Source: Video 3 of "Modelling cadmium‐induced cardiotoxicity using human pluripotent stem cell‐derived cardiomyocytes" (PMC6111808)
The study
The authors differentiate H9 human embryonic stem cells into cardiomyocytes (H9-CMs), expose them to cadmium chloride (CdCl2), and examine the cells' form, survival and electrical activity.

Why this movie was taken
It belongs to a dose series in which clusters of H9-CMs were followed with 0, 30 or 100 µM CdCl2 for 24 h. If the file order holds, this is the 0 µM condition (no cadmium). It is transmitted-light imaging of one field, with no fluorescent marker. The picture opens with a wheel-shaped wipe from black, which is an editing effect. Frame interval, playback speed, time within the treatment and scale are not given; many frames are repeats.

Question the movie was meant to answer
What do H9-CMs in this condition look like, and do they move or change shape during the recording?

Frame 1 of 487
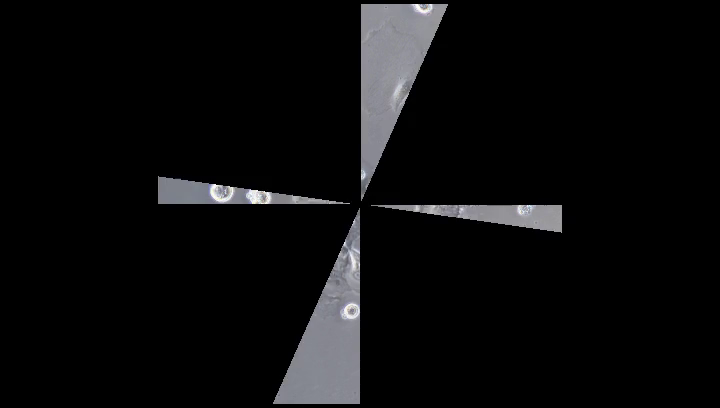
These are cardiomyocytes grown from H9 human embryonic stem cells, living as attached clusters and scattered single cells. Such cells normally beat on their own: an action potential opens L-type calcium channels, the incoming calcium triggers more release from internal stores, and the sarcomeres shorten, pulling on neighbours and on the dish through adhesions. Gap junctions can pass the beat through a cluster. Cadmium threatens this in several ways known from other work, by blocking calcium channels, binding protein thiols and causing oxidative stress, which can end in cell death. By its place in the paper's file series, this is more likely the clip of enzymatically dissociated H9 cardiomyocytes than the 24 h no-cadmium clip. In that case it would show how digested cells beat after replating, without a cadmium challenge.

Only slices of the field are exposed so far, but they hold cells in different states. Near the middle, cells are attached and packed together, one with a clear round outline that is probably its nucleus. Above them, a cell has flattened into a very thin sheet with a faint, ragged margin, a sign of firm adhesion, beside a thicker, spindle-like body. Several other cells are round and strongly refractile, so they are poorly attached or not spread; some, with small blebs, may be dying, perhaps from dissociation and plating. One frame cannot show whether anything beats.

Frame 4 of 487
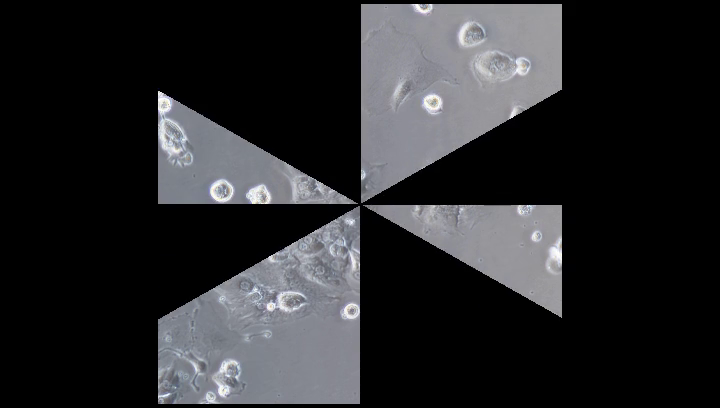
The cells hold still over these four frames: those already in view keep their outlines and positions, with no visible twitch. The apparent change is only the opening wipe exposing more of the field, and so short a stretch cannot rule out beating or slow crawling.

The cluster now reads as a cohesive, partly layered patch. Its cells press together around several round outlines, probably nuclei, and flatten into thin skirts at the border, where adhesions probably hold actin-rich edges against the tension of the group. Such contacts would allow mechanical and electrical coupling, though neither is shown here.

The spindle-like body I described as beside the thin sheet now looks like the thick central part of that same cell, whose margin is drawn into a pointed corner. An oval neighbour contains two rounded outlines, possibly two nuclei. A slender, branched cell away from the cluster may be a non-myocyte, but shape alone cannot identify it.

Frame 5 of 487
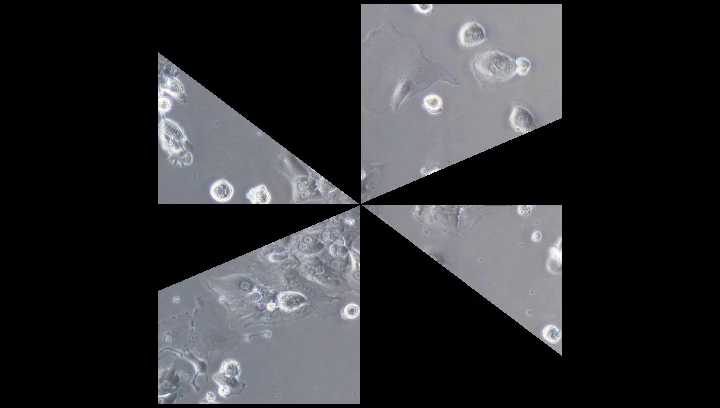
The cells again show no beat, crawling or change of shape: every outline visible in both frames stays in place, and the newly visible cells come from the opening wipe. Since many frames are repeats, this stillness says little about whether they contract.

What is newly exposed adds to the picture of adhesion. At one end of the cluster, a cell with a clear round nucleus thins into a broad sheet that tapers to a point, and another border of the group also draws out into a tapered extension. Such corners usually form where strong adhesions resist actomyosin tension while the edge between them is pulled inward, so the cluster is probably under steady tension even without a visible twitch.

Away from it, a compact oval cell has a weaker halo than the round, refractile ones, so it is probably partly spread. The population therefore spans loosely attached to firmly flattened cells; this mixture alone does not indicate toxicity.

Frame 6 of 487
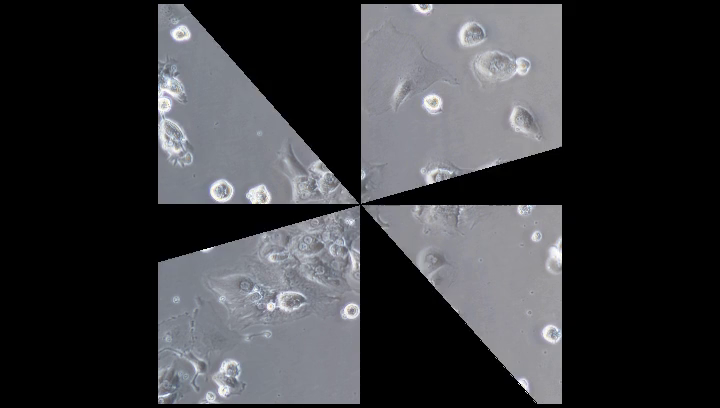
The cells again show no beat, crawling or change of shape: those visible in both frames keep their outlines, and the wipe accounts for the difference. Two frames still cannot separate quiet cells from repeated images.

The newly exposed cells suggest that some single cells are polarized. Beside the detached-looking round cells, a flattened cell has a smooth, broad, curved margin on one side of its central body, probably around the nucleus, and narrows to a point on the other. A second thin cell lies against it. In crawling cells, such a broad edge is often pushed out by branched actin while myosin tension narrows the rear, but uneven adhesion could hold a stationary cell in the same shape.

The compact oval cell I noted earlier is now fully exposed and proves to be teardrop-shaped, with a tapered end probably anchored to the dish. This strengthens the reading that it is partly spread, not simply rounded.

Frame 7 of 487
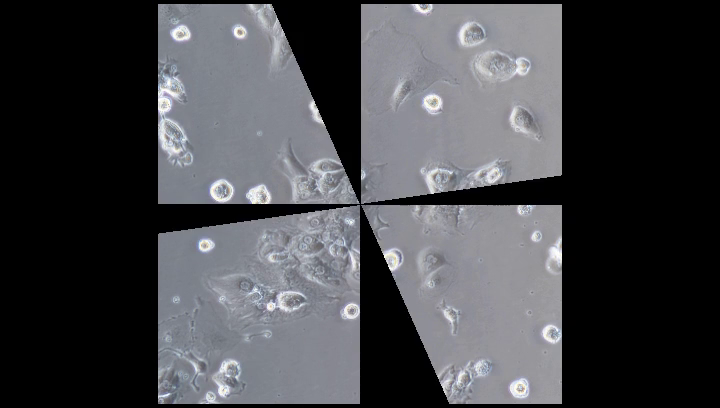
The cells again hold their shapes and positions, with no visible beat or crawling; the wipe only uncovers more of them.

The newly exposed cells show how contact shapes spreading. The second thin cell I noted beside the polarized one is a broad, faint sheet around its own thicker centre, and the two meet along a distinct border. They may be recent sisters or cells that met, and contact may be limiting spreading along that border, so the first cell's lopsided shape is weaker evidence for crawling than I suggested. Elsewhere, two thick-bodied cells are joined by a thin bridge with an inwardly curved free edge, consistent with actomyosin tension held between adhesions.

Just beyond the thin pair, a small cell has a compact, refractile body and short, blunt processes, so it is either poorly spread or partly retracted. A round, bumpy cell beside a small clump may be blebbing and dying, but one view cannot establish that.

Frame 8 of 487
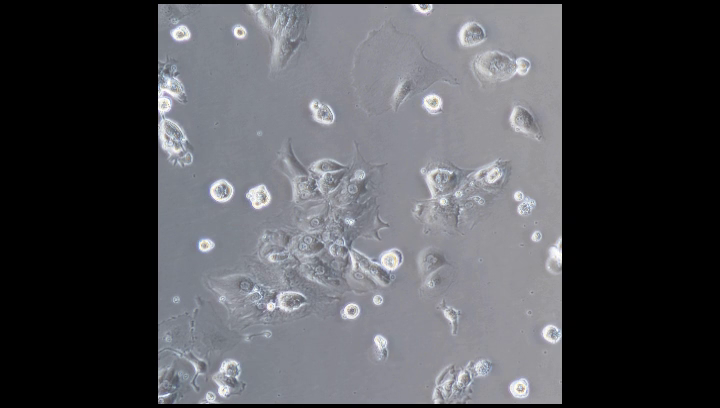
The cells still hold their shapes and positions, with no visible beat or crawling. The wipe is now complete, so later differences can be read as cell behaviour.

The full view shows cardiomyocytes gathered in separate islands, with single cells between them. Inside the main cluster, cells press closely together around many round nuclei, some containing distinct dots that are probably nucleoli. Its free edge facing the next island is scalloped into inward arcs between pointed tips, supporting the earlier reading of steady tension held at adhesions. The two thick-bodied cells joined by a bridge prove to belong to a second island with flatter cells, so the curved edge I described is that group's outer border.

A cell-free gap separates these two islands. Gap junctions could share a beat within each, but with no contact visible across the gap, the islands would probably beat independently.

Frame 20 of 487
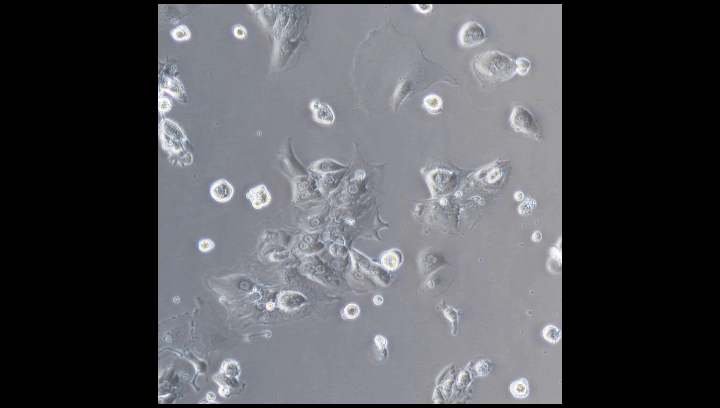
The cells hold still through most of this first full view, then begin to move in its last image. The compact, half-rounded cell beside the isolated oval cell spreads abruptly, widening by almost 3% in area. At the same moment, borders and nuclei inside the main island begin to shift and soften, while its pointed tips and inward arcs stay fixed. The cells were probably already shortened when the view opened and are now starting to let go: as calcium is cleared, cross-bridges detach and stretched elements such as titin restore length. A one-way change cannot yet prove a beat. The very thin sheet-like cell neither advances nor retracts its margin, and the far round cells hold still, so a focus or stage shift is unlikely.

The bumpy round cell beside the main island keeps the same knobs. Active blebs elsewhere expand for about 10–30 s and retract over 1–2 min (PMC4632591). Its stillness could mean that little real time passed or that the knobs are fixed remnants of a dying cell.

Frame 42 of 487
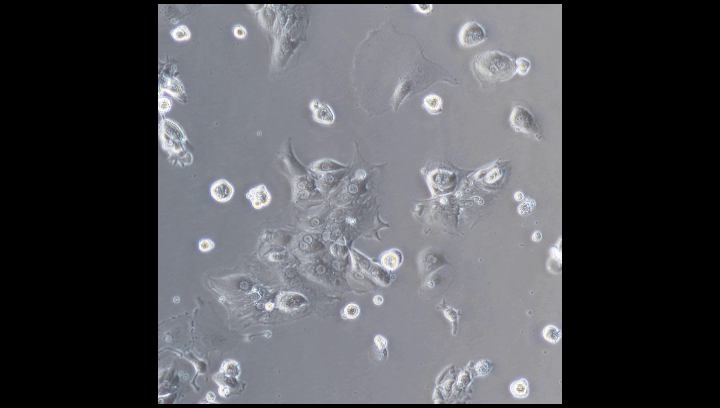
The main island finishes relaxing, and the second island contracts while it does. Early in the interval the main island's interior spreads outward by almost 1% in area: the nuclei sharpen because the cell bodies thin and flatten, and the creases below the lens-shaped cell open. Its pointed tips do not follow. This fits cross-bridge release and elastic recoil between fixed adhesions. The isolated oval cell with two rounded outlines also widens, so it too was probably relaxing from a contraction of its own.

The second island then shortens by about 1.6% in area, its thick-bodied cells drawing inward while the main island lies flat, and it is still shortened at the end. The two islands therefore act at different moments, as expected if each has its own pacemaking cells and no electrical contact crosses the gap. The lower cells of the island at the top of the field have barely begun to move. The thin sheet and the bright round cell touching the long flank cells keep their positions, which argues against a focus change.

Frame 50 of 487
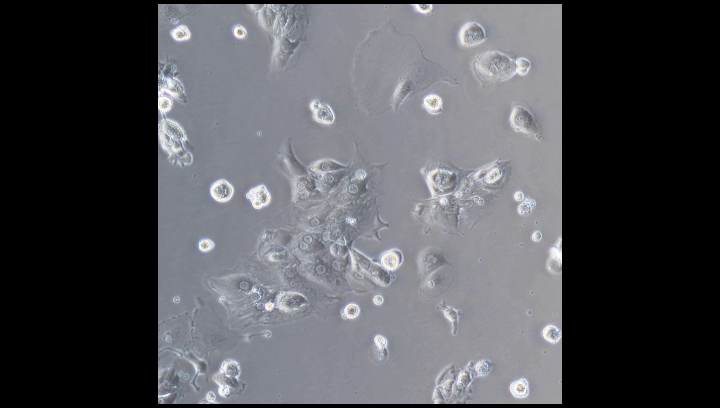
The island at the top of the field now contracts, by about 1% in area. Its lowest cell shows it best: smooth and continuous with those above at first, it then gains a rounded outline, probably its nucleus, and a sharper curved border ending in a small corner, while its tapered tip stays anchored. Shortening sarcomeres would raise and bunch the cell body in this way against a fixed tip.

Other cells contract in the same few images. The bright, heaped cluster at the edge of the field draws inward by nearly 2%, and the isolated oval cell and its half-rounded neighbour shorten together, by roughly 1.5–3.5%. The second island is still shortened from its earlier pull. The main island shows no matching pull: it stays relaxed, with nuclei and pointed margins in place. Activity is thus widespread among groups and single cells but not shared by all of them, which fits several separate pacemakers rather than one excitation crossing the dish. Recoil of this upper island has not been seen yet.

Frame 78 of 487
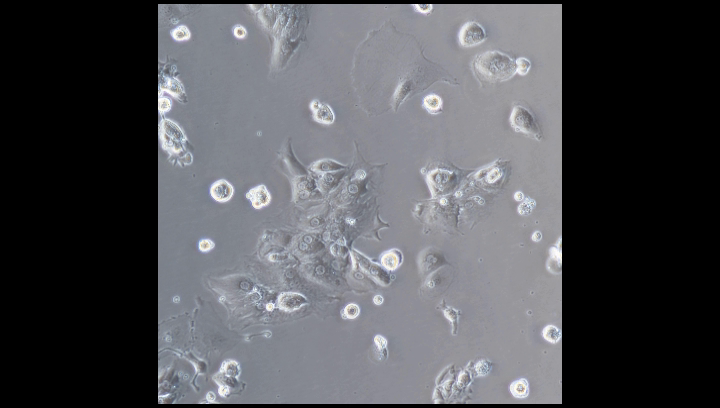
The upper island relaxes, supplying the recoil missing from the last note. Its lowest cell holds its shortened form at first, then its side corner is drawn back into a smoother border, the rounded outline fades, and it again looks continuous with those above it while its tapered tip stays anchored. The second island, the edge cluster, the oval cell and its half-rounded neighbour all lengthen too, each near its own moment. In a beating cardiomyocyte, calcium is pumped back into stores and out of the cell, cross-bridges release, and titin helps restore length; that probably happens here, though calcium is not imaged.

The main island stays flat until the very end, then starts a new contraction. The long flank cells leading to the bright round cell are already about halfway through their shortening, while the cells below the lens-shaped one have made only about a fifth of theirs. Excitation may therefore enter near the flank or lower part and spread upward through gap junctions, although a stiffer attachment could also delay the upper cells. The anchored tips do not move.

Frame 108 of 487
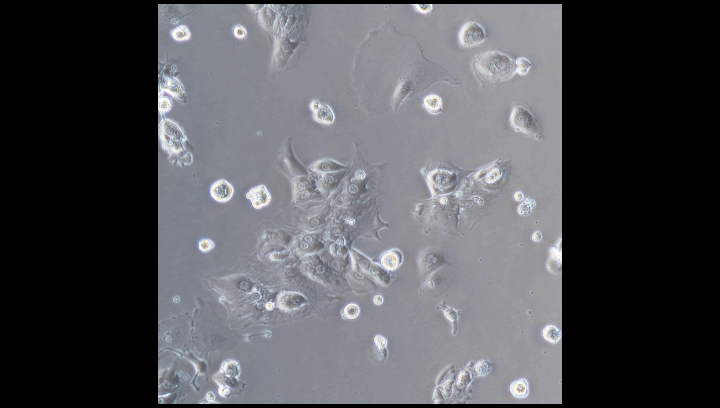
The main island completes a contraction and then starts to release it. Early in the interval its cells bunch: the cell with paired nuclei gains a strong lower border, creases gather where the upper and middle cells meet, and the island's interior shrinks by about 0.85% in area. The paired nuclei shift toward the island's lower centre, while the thick bright cell and the long flank cells shift the opposite way to meet them. The pointed tips stay put. This is what sarcomere shortening between firm adhesions should do: the interior converges and the edges bear the load. The bunched form lasts for several images, then loosens, and by the end part of the pull has been given back, presumably as calcium falls.

The oval cell and its half-rounded neighbour also shorten and lengthen once during this time. As the main island lets go, the second island contracts and the upper island's lowest cell begins to regain its sharp, shortened form. These groups do not wait for each other, which supports separate pacemakers. The thin sheet and the bumpy round cell hold still.

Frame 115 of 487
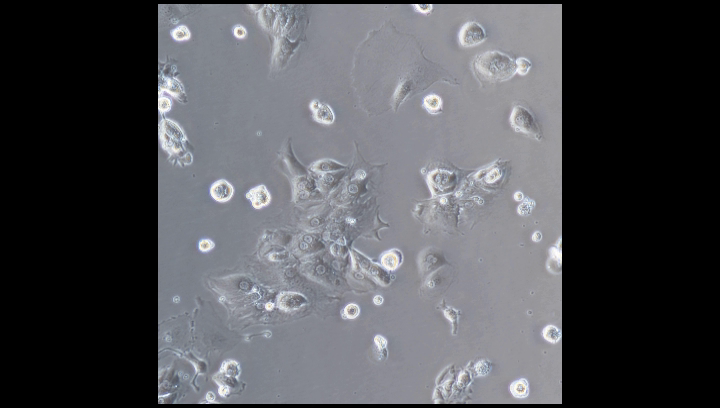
The main island relaxes almost completely, so its bunching was one contraction of a beat. The cell with paired nuclei and the neighbour below lose their folded, bright borders and flatten, leaving the nuclei in clearer view. The nuclei slide slightly back outward as the cell bodies thin, while the pointed tips stay where they were. Probably calcium is falling and cross-bridges are releasing, letting the stretched cells and their contacts spring back.

The upper island does the opposite. The sharp border and side corner of its lowest cell now stand out, and the group shortens to about 1% below its resting area while the main island flattens. The second island is also held shortened, and the edge cluster has just begun to draw in. The groups are therefore out of step with the main island, as expected if separate pacemaking cells drive them across cell-free gaps. The bumpy round cell and the thin sheet-like cell stay unchanged.

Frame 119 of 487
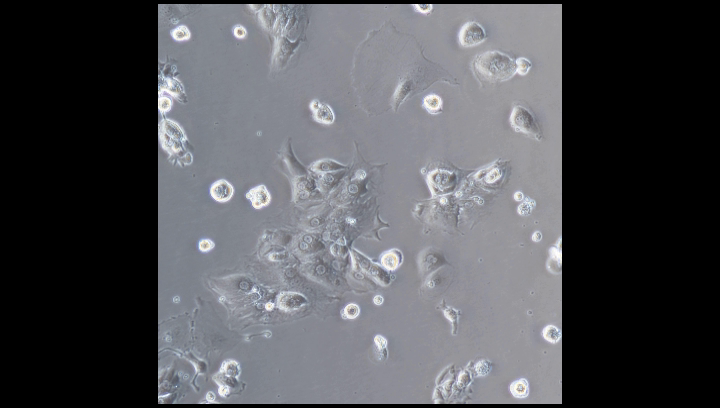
The cells change only a little over these four frames, but the view is a new image rather than a repeat. The main island settles further toward rest: the cell with paired nuclei and the neighbour below remain flat, and the tall pointed cell at the upper corner keeps its inward-curved edge and anchored tip. Passive recoil usually slows near the end like this, once most cross-bridges have let go and only elastic elements are still drawing the cells back to length.

Meanwhile the other groups hold or deepen their contraction. The edge cluster draws in further, the second island stays fully shortened, and the lowest cell of the upper island keeps its sharp border and side corner although that group may have begun to ease. The contrast between a relaxing main island and contracted neighbours is thus seen in two distinct images, which adds modest support for separate timing. The bumpy round cell keeps its knobs, so it gives no sign of active blebbing.

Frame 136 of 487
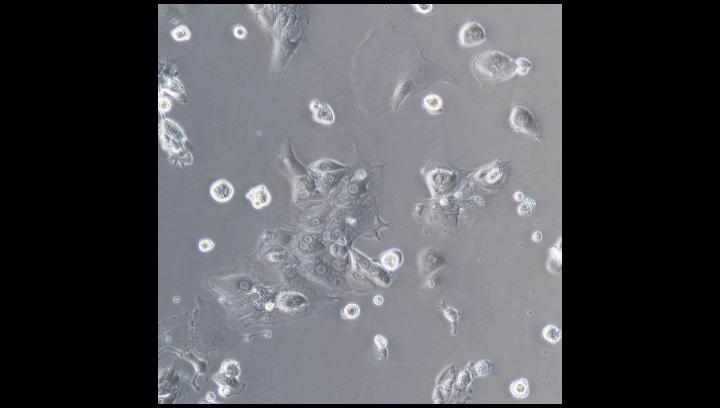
The upper island relaxes again, completing a second cycle of pull and release. Its lowest cell stays shortened at first, then its sharp border and side corner give way to a smoother flank, and it blends back into the cells above while its tapered tip remains anchored. Returning to nearly the same form twice favours beating over slow border remodelling: calcium is probably being cleared, letting cross-bridges detach and the stretched cytoskeleton restore the cell's length. The second island and the edge cluster lengthen at about the same moment, so three groups that contracted within a short span also release within one.

The main island stays flat throughout, its paired nuclei and pointed margins in place, so all four groups now appear relaxed or nearly so. The isolated oval cell and its half-rounded neighbour do the reverse and shorten again, already their third pull since the whole field came into view if the shortened form at the start is counted as one. These smaller units beat faster than the islands. The unchanged thin sheet argues against a general focus shift.

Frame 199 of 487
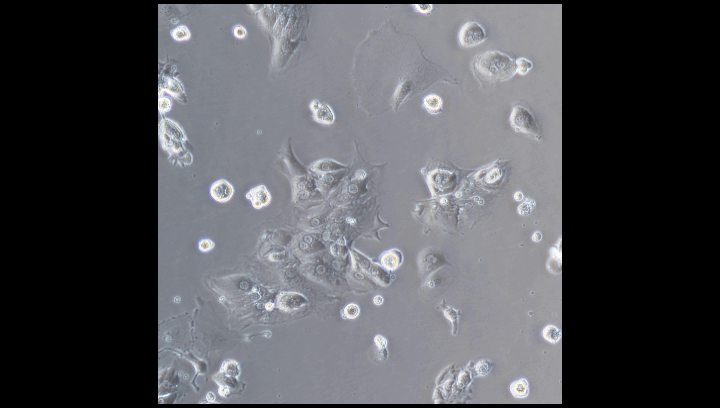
The main island contracts and relaxes again, so beating is now the best explanation for its shape changes. It stays flat at first, then midway its cell bodies bunch up. The cell with paired nuclei regains strong borders, and creases gather between the upper and middle cells. The bunched form persists, then the island returns almost exactly to its starting shape while its pointed tips stay anchored. Reversible shortening fits sarcomere contraction followed by calcium removal and elastic recoil. The long flank cells again lead slightly and the upper cells follow, so excitation probably spreads through gap junctions from near the flank, though no electrical signal is shown.

The upper island contracts within the same stretch and also relaxes by the end, but this overlap looks like coincidence: its successive contractions come about 60 frames apart, against about 80 for the main island. The second island and the edge cluster contract later and have not fully released. Each group keeps its own rhythm. On the small round body attached to the isolated oval cell, a blunt knob has begun to protrude, probably a bleb.

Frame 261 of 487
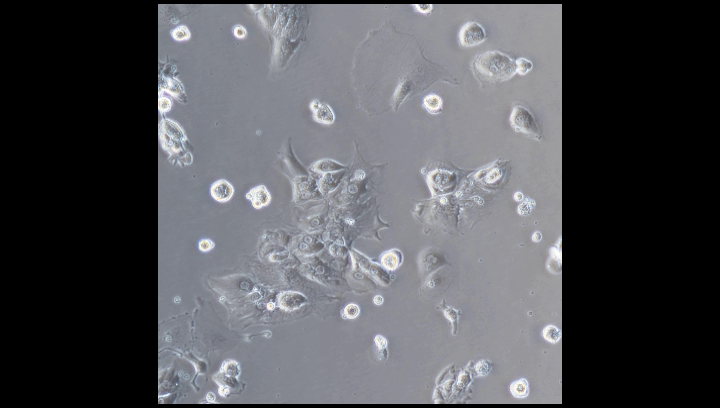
The main island contracts a third time, after staying flat for most of the interval, and repeats nearly the same shape change as before. Late on, its cell bodies thicken: the cell with paired nuclei gains a strong lower border, creases run through the middle, and the cells just below the lens-shaped one at the top become sharply raised. The long flank cells and the lower part again lead the upper cells slightly, consistent with excitation spreading through gap junctions, although mechanical pulling could move some cells passively. Nuclei shift inward while the pointed tips hold, so sarcomere force is loading firm adhesions rather than moving the island. Release is barely under way.

The second island is beating too: it finishes relaxing early on, rests, then shortens by nearly 2% just after the main island does. The upper island contracts slightly before the main one and has already let go. Because these groups meet in different order each time, the near coincidence need not mean coupling. The knob on the small round body beside the oval cell has grown, which fits a slowly swelling bleb.

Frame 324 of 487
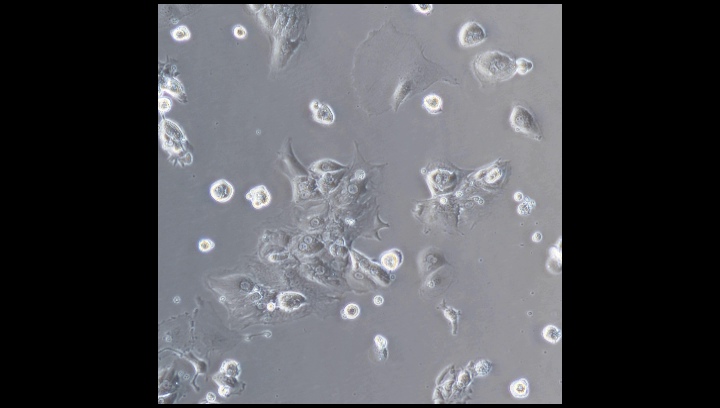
The main island completes its third beat and enters a fourth. It stays bunched at first, then relaxes: the creases below the lens-shaped cell fade, the cell with paired nuclei loses its strong lower border, and the middle of the island flattens. It rests in that form for several views before the same borders and creases return at the end. Because the island comes back to nearly the same contracted shape while its pointed tips stay anchored, this is repeated shortening of the same coupled cells rather than remodelling. Calcium probably falls during the rest, and the next excitation releases it again.

The upper island runs out of phase: it contracts while the main island rests and has become smooth again as the main island bunches. The second island relaxes soon after the main one and begins its next pull at the very end.

The isolated oval cell shortens and lengthens twice in this time, its two rounded outlines, probably nuclei, changing clarity as its body thickens and thins. Its half-rounded neighbour beats alongside it. The thin sheet holds still.

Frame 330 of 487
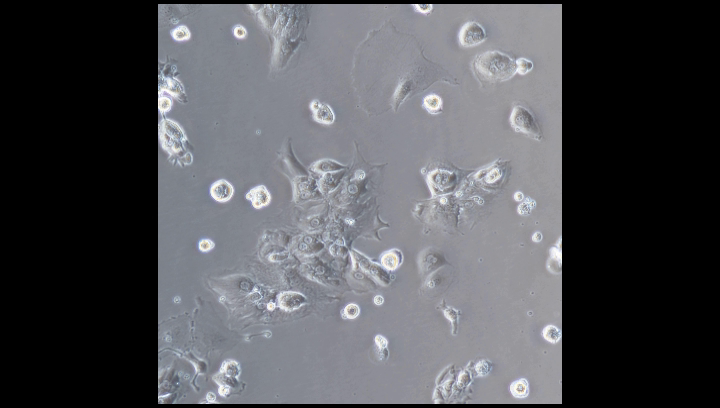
The main island finishes tightening into its fourth contraction. Its interior draws in a little further, the cell with paired nuclei has its strong lower border, and the creases below the lens-shaped cell are fully formed while the pointed tips stay anchored. Calcium is probably still high enough here to keep cross-bridges engaged before relaxation begins.

The neighbours show how separate the rhythms are. The edge cluster contracts within these few frames, from near rest to almost 2% smaller. The second island deepens the contraction it had just started. The upper island does the opposite: its lowest cell is smooth and its cells lie at their resting length, so it is relaxed while the main island pulls. The isolated oval cell is easing from its last beat, and its two rounded outlines persist. The thin sheet and the bumpy round cell show no crawling or active blebbing.

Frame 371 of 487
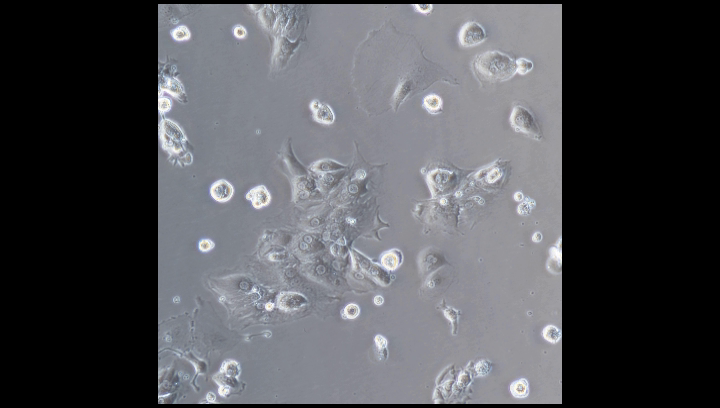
The main island completes its fourth beat. It stays bunched at first, then relaxes over a few successive images and remains flat. The cell with paired nuclei loses its strong lower border, the creases below the lens-shaped cell open out, and round nuclei become distinct throughout the lower half. The anchored tips do not follow, so the cell bodies have lengthened and thinned between firm adhesions, probably as calcium is cleared and cross-bridges detach. The edge cluster and the second island let go at about the same time.

The upper island contracts shortly afterwards. Its lowest cell goes from smooth to sharply bordered, with a side corner and a visible rounded outline, and the group as a whole shrinks by about 1% in area, so the crisp form is the shortened one even though relaxed cells in the main island also show their nuclei well. It stays contracted while the main island rests. The two islands thus remain out of step here, as their different beat intervals predict. The oval cell shortens and relengthens once more.

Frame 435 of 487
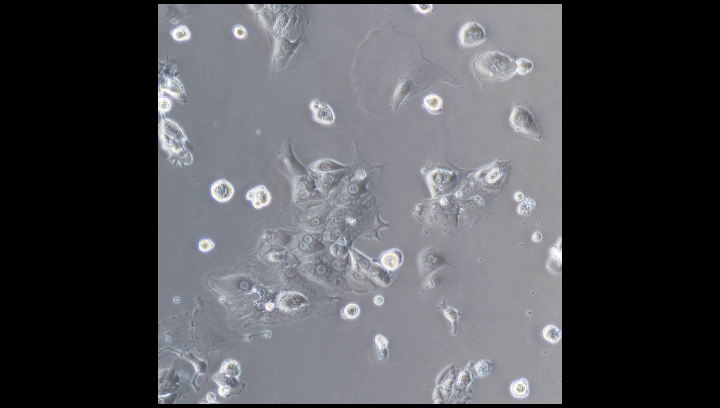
The main island completes a fifth beat within this interval. It stays flat at first, then bunches within a few images: the cells below the lens-shaped one rise sharply, creases gather toward the junction between the island's upper and middle parts, and the cell with paired nuclei regains its strong lower border. The bunched form holds for several views before the island flattens to nearly its starting shape. Excitation probably spreads quickly through gap junctions, with calcium release and then removal driving the two shape changes. The pointed tips hold, and the round cell against the long flank cells is not pulled away, so the force appears to be borne mostly inside the island. Returning to the same form after five contractions shows no visible loss of contractility or adhesion.

The second island contracts and relaxes almost together with the main one this time, because its shorter interval has gradually brought the two into step; earlier it pulled while the main island lay flat. The upper island relaxes early, then contracts again as the main island lets go. Its lowest cell is therefore crisp, and shortened, at both ends.

